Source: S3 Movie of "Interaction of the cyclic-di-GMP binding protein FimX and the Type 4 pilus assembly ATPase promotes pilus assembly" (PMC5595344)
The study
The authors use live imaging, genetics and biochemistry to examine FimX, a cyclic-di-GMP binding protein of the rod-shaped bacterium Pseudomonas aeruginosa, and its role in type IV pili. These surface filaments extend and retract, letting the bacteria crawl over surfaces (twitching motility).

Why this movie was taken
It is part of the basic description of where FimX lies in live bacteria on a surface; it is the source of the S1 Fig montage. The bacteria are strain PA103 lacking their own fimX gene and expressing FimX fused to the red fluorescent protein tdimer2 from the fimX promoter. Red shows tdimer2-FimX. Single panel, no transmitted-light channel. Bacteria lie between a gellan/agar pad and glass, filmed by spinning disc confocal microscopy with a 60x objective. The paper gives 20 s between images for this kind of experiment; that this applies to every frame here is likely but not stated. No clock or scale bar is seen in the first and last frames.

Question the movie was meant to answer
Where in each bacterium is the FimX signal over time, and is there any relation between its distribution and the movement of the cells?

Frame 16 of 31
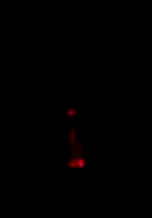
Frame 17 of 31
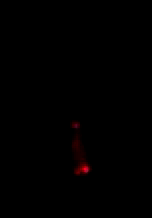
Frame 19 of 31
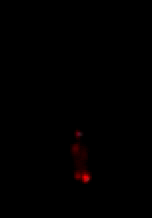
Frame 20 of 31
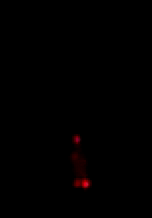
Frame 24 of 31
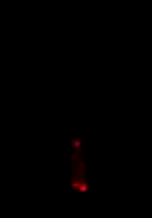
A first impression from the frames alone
The third rod seems to hop between two fixed docking positions, visiting the second one briefly before settling there. Seen: through frame 16 the third rod's focus stays about 6.4 cell widths behind the middle rod's front. In 17 it lies about 5.6 widths behind the outer rod's front. In 18 it returns to the old spacing behind the middle rod, and in 19 it is again about 5.6 widths behind the outer rod, a spacing held with little change through 27. The notes read 17-18 as a surge and recoil, but the spacing in 17 already matches the final one. Inference: the rod may switch between two preferred contacts, end to end with one neighbour or the other, rather than sliding continuously. Adhesive poles, pili attached to a neighbour's rear pole, or simple end-to-end steric contact could each give discrete stops. The match in 17 could be chance.

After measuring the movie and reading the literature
A towed bacterium swaps which neighbour it trails
In the one moving trio filmed, the rear cell first kept a fixed distance behind one neighbour and, after a lurch forward and back, a fixed distance behind the other; during the lurch it was not visibly in its final place, so this looks more like rods jostling end to end than a cell hopping between two docking sites.

What cannot be tested comes first: there are no cell outlines, no labelled pili and only one event, so the cause of the spacing is inferred.

Three Pseudomonas rods move together. Two lie side by side with bright FimX at their leading poles; a third trails, its visible FimX at its rear. The source paper shows this third rod in S1 Fig as a cell being pulled.

The reader's numbers hold. In 9 of 9 frames (9-16, 18) the third rod's focus stays 51.1 +/- 0.6 px behind the middle rod's front, while its distance to the outer rod's front varies more (54.6 +/- 2.6). In 9 of 9 frames (19-27) this reverses: 44.5 +/- 0.7 px to the outer rod, 41.3 +/- 1.5 to the middle one. The contrast before the swap weakens to p = 0.06 without frames 9-10. Frame 17 gives 44.7 px to the outer rod; frame 18 returns to 51.2 behind the middle one. The third rod jumps forward, back and forward again.

A dim second focus stays about 28 px behind the middle rod's front, so it marks that rod's rear. In frames 2-4, when the third rod lies beside the others, it measures about 21-22 px from focus to front edge. The outer rod's rear edge lies 19-22 px behind its front. Contact thus predicts about 52-53 and 40-44 px; 51.1 and 44.5 are seen. Packing end to end roughly explains both stops, though the second is slightly long, leaving room for a small gap or link. From frame 19 the lane behind the outer rod is filled in 9 of 9 frames, against 0 of 10 before; part of that light may come from its neighbour, as it is brighter than the third rod's earlier mid-body.

Frame 17 is where the hopping reading weakens. That lane is nearly empty and the third rod's body still lies in the middle rod's lane. Its 45.8 px to the middle rod fits neither plateau, and the outer rod had fallen behind the middle one; at the usual offset the distance would be 48.7 px. Against this, whole-frame correlation places 17 nearer to 19-20 than to 16 or 18, and a glancing touch cannot be excluded. I read a partial slip, a recoil, then a successful slip. Frames 2-4 pass through other spacings, so these are not the only positions.

S2 and S4 are the same pixels; neither they nor S1 shows a comparable trio. Steric entrainment of twitching rods is known from simulation and jerky pilus motion from single cells. What is left as new is one measured change of neighbour; the frame-17 docking visit is not supported.

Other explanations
1. Pilus or adhesive attachment to a neighbour's rear pole sets the spacing (about 13%). For: the follower keeps up through surges and recoils; T-R slightly exceeds contact. Against: rod lengths nearly suffice; its visible FimX focus is at the trailing pole. Untested: pili are not labelled.
2. Continuous sliding with no preferred spacing (about 10%). For: frames 2-4 pass through 33-40 px, and 17 has T-L 45.8. Against: two flat plateaus, 9 of 9 frames each, with the tight reference swapping.
3. True two-state docking with a visit in frame 17 (about 8%). For: T-R 44.7 equals the later 44.5; 18 returns to plateau 1. Against: T-L is off plateau 2, the outer lane is nearly empty, R is displaced. One frame cannot exclude chance.
4. Measurement or movie artefact (about 4%). For: small, display-clipped file, fading foci. Against: errors of 0.2 px or less against 5-10 px changes; S1 Fig shows both arrangements.

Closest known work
Nearest: PMC5595344 (source, opened in passages): same cell shown being pulled; left as new, only the fixed spacing and the change of neighbour, 1 event.
PMC7330051 (opened, passages): simulated twitching rods align and move in clusters through excluded volume alone, entraining neighbours. Same proposed mechanism; no end-to-end stops in the passages read.
PMC4263163 (opened, passages): single P. aeruginosa cells alternate slow pulls and fast slingshots. Same jerky motion; single cells.
PMC11868832 (opened, passages): wild-type collisions show more touch-turn than touch-upright. Same species and contact; no trailing.
PMC5253354 (opened, passages): furrow following and rafts. Same collective setting; larger scale.

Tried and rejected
Field drift as cause of the lurch: rejected, T moves against L and R. M as the third rod's front: rejected, M-L stays constant across the swap. Frame 17 as a visit behind the outer rod: not supported; the lane test finds the filled lane in 9 of 9 later frames but not in 17. Added on re-check: third rod's length measured independently; contact roughly predicts both spacings, but T-R runs 0.5-4.5 px long, so confidence was lowered from 75% to 65%. A gap test along T-M and T-R was inconclusive: the third rod's body is too dim to separate from a gap. Replication: none. Whole-frame correlation of 17 favours 20 (0.91) and 19 (0.81) over 16 and 18 (0.66, 0.70): this goes against my reading of 17; I give it little weight because the frames are aligned on the front foci and the crop includes T, so it mainly restates the T-to-front distance.

